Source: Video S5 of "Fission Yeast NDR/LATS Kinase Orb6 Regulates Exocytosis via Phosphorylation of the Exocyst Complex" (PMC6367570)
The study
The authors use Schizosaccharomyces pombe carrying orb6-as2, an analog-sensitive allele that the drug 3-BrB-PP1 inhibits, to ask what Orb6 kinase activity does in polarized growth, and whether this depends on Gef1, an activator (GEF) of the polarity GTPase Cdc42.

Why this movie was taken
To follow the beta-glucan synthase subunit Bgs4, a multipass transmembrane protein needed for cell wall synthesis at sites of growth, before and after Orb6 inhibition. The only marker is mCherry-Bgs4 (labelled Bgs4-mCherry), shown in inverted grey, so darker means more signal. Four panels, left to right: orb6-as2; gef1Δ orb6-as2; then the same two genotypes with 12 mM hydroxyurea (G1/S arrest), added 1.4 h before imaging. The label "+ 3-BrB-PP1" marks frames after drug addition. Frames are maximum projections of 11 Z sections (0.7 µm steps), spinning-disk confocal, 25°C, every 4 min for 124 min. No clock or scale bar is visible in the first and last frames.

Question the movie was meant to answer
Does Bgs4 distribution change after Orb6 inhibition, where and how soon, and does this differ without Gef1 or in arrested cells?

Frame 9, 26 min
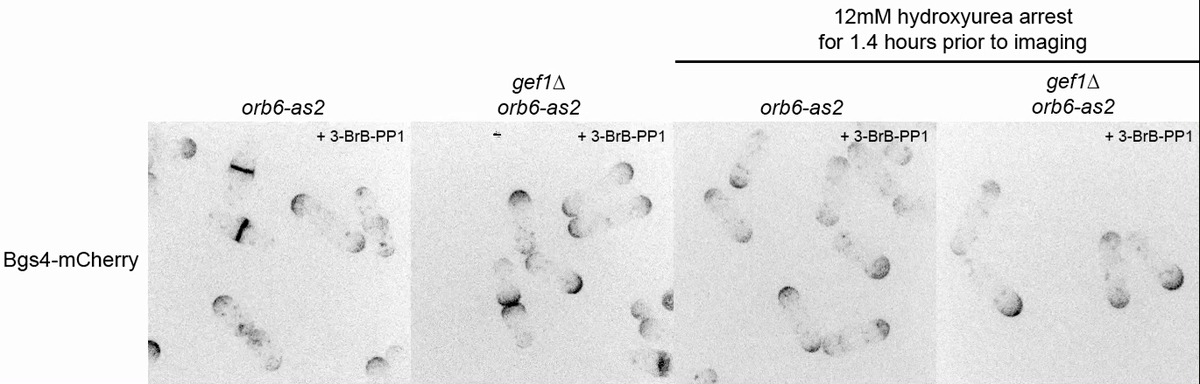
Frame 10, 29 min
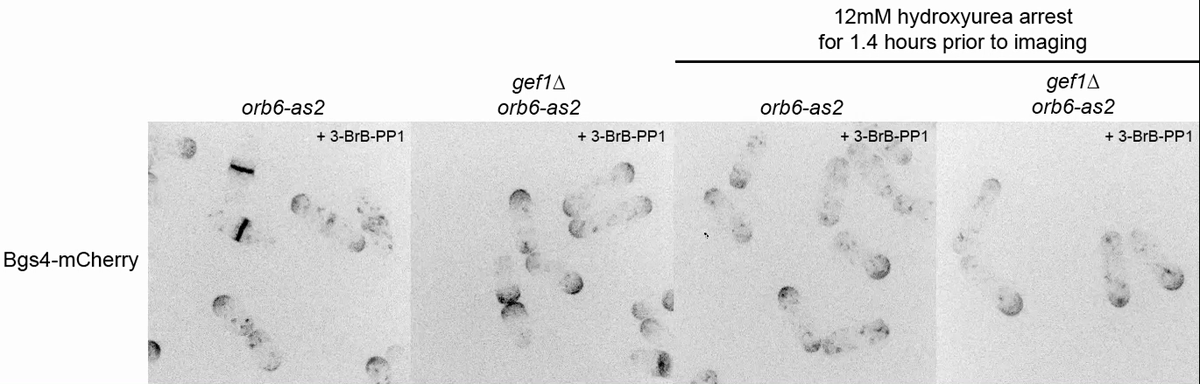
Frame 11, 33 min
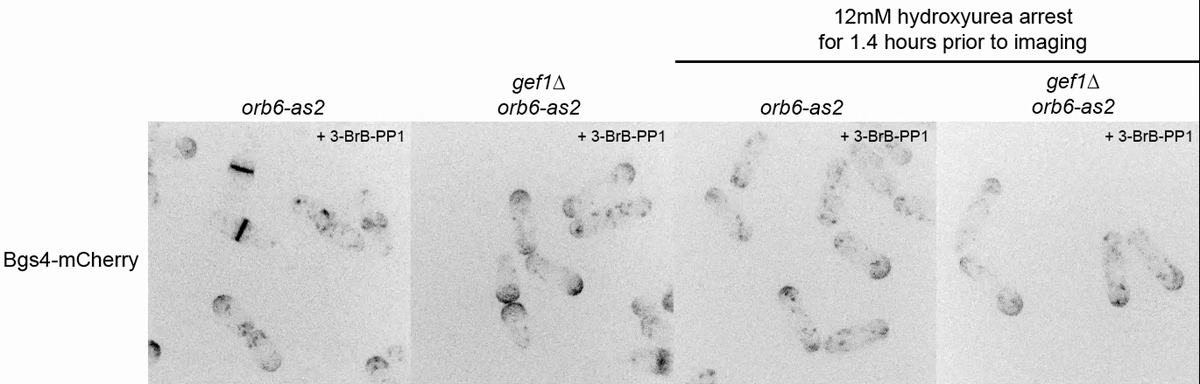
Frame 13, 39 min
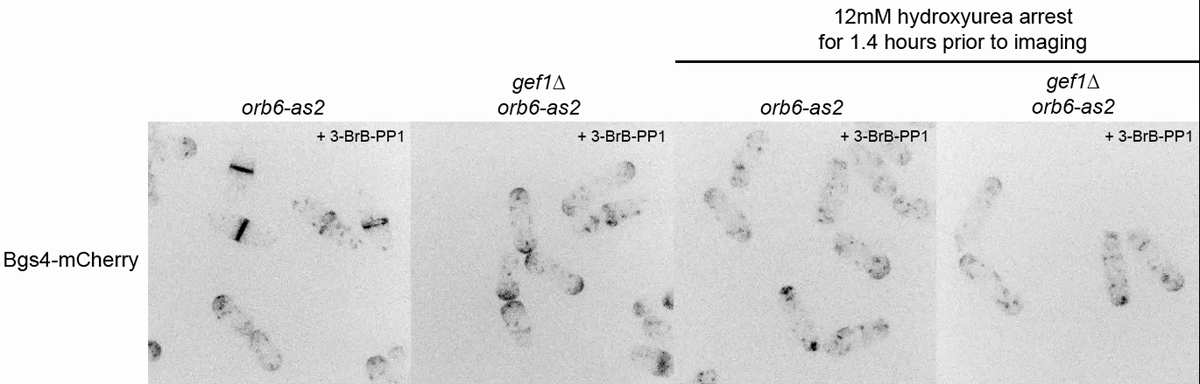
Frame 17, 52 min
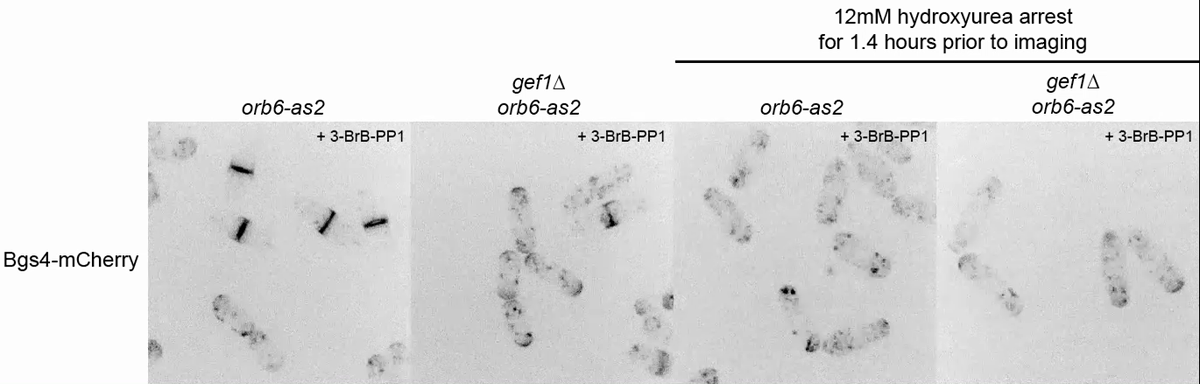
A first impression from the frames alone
Septa made around or after drug addition lose their Bgs4 without visible rounding apart of the daughters. Seen: the orb6-as2 pair at 0 min and the gef1Δ daughters at 26 min have domed, abutting new ends capped with Bgs4. The two oldest orb6-as2 septa instead fade in place (about 65-104 min), and each divider still looks like one nearly straight rod with a faint mid-line at 124 min, while Bgs4 moves to the old ends. Established: separation needs glucanases to digest the primary septum, and related NDR kinase pathways are tied to separation in other yeasts. Inference: Orb6 activity may be needed to restart separation after septation, so that Bgs4 release and old-end loading run ahead of separation. The notes treated Bgs4 release as a sign of separation; it may be uncoupled from it. The movie may simply end too early.

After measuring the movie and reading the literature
Orb6-inhibited cells release Bgs4 but stay joined
When the kinase Orb6 is switched off, dividing fission yeast build the cross-wall and later clear the wall-making enzyme Bgs4 from it while the daughters are still joined (2 of 2 cells here, 7 of 7 in a related movie), a separation defect whose main point the authors already report.

First, what could not be tested: no opened movie shows Bgs4 through division in untreated plain orb6-as2 or in drug-treated orb6+ cells, and none has a wall stain or a glucanase marker. The comparison below comes from a related movie with extra mutations.

A fission yeast cell divides by building a cross-wall and then dissolving its middle layer, so the daughters round apart. The first reader noticed that with Orb6 inhibited, the two oldest cross-walls lost the wall-making enzyme Bgs4 although the daughters never rounded apart.

That holds in 2 of 2 cells. Septal Bgs4 halves about 64 and 72 min after the first drug frame, while a younger septum in the same panel stays near its maximum, which argues against bleaching. At the end neither cell has a waist (0.94 and 1.06, against 0.41 for a separated pair), though this measure missed a second separated pair. Bgs4 clearly returns to old ends in one of the two cells. The clock needs correcting: the first eight frames are one held picture, and the interval across drug addition is unknown, so these septa may have closed before the drug.

In Video S8, 8 of 8 cells that split before or about drug addition dome while Bgs4 still lines the new ends, whereas 7 of 7 septa dense at drug addition are flat when Bgs4 has halved. These counts are by eye; an automatic notch ratio did not separate the groups. Separation is delayed rather than always blocked: at least four of the seven later hinge, round or notch. In Video S1, without Bgs4, 5 of 5 treated septated cells remain joined about three hours later, while one untreated cell separates in 30-45 min. Methanol-treated cells separate.

The main point is already in the paper. It reports the separation defect, shows it in Figure 1A, links it to Bgs4 in this movie, and proposes that Orb6 is needed to secrete the enzymes that dissolve the septum; secretion is strongly reduced in Figure 3B. The opened 2016 study reported the same defect and its suppression by loss of the RNA-binding protein Sts5. Whether secretion, enzyme production or both fail is untested here.

One detail is left. The paper stresses that Bgs4 stays at the septum for long periods and arrows only such septa in Figure 2B, yet the same figure contains the joined cells that have cleared it. Doming precedes Bgs4 loss in comparison cells; the order is reversed in the nine treated cells counted. This suggests that losing Bgs4 is no proxy for separation. It is a modest consequence of a published defect, so interest is low.

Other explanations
1. The movie ends too early and separation is merely slow (about 5% as a normal schedule; delay rather than block is quite possible). For: at least 4 of 7 treated S8 cells notch or hinge later. Against normal schedule: order differs, with 8 of 8 comparison cells doming while Bgs4 remains and 7 of 7 treated flat when it is half gone; 5 of 5 joined for about 3 h in S1.
2. Bleaching, focus or display scaling (about 2%). Against: C in the same panel stays near its maximum to f29 while A and B fade; old ends gain signal in B.
3. A and B have separated but the projected membrane marker hides it (about 10%, more for blotchy A). For: the width measure missed pair G. Against: it detects the other pair (0.41), and B's outline is smooth.
4. Drug effect unrelated to Orb6 (<3%). Against: the authors report treated orb6+ and methanol controls normal. Dividing orb6+ cells with Bgs4 were not seen by me.
5. Reduced hydrolase expression through Sts5, alone or with failed secretion (about 35% as a contributor). For: sts5 loss suppresses the orb6-as2 separation defect. Movies cannot tell.

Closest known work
Nearest: PMC6367570 (source, opened): same cells, same separation defect, same proposed cause. Left over: it stresses long Bgs4 retention and does not state that release precedes separation.
PMC5011436 (Nuñez 2016, opened at passages): inhibited orb6-as2 shows separation defects and a higher septation index, suppressed by sts5 loss; states that Orb6 re-activation after septation promotes separation (citing Gupta 2014, not opened). The passages read do not follow Bgs4.
PMC3224761 (opened at passages): review of cross-talk between septation and Orb6 networks; notes the related budding yeast pathways act on Ace2 in separation. No Bgs4.
PMC12578440 and PMC12132233: search abstracts only, not opened.

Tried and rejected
Linear time labels (held frames). Automatic waist width for pair G (window missed the notch) and for S8 (misplaced line) in a check. Automatic septum tracks in S8 merge septa with domes, so lengths are not used as lifetimes. A rim/core notch ratio in S8 does not separate the groups cleanly: at half-loss treated cells give 0.76-1.05 and comparison cells 0.51-1.72, because hinged pairs U7 and U8 read above 1 and T2 reads 0.76; the 7 of 7 and 8 of 8 counts are by eye on the aligned montage, unblinded. My earlier count of 9 comparison cells included one not in that montage and is reduced to 8. Septum lifetime against untreated Bgs4: pre-drug window about 28 min, too short.

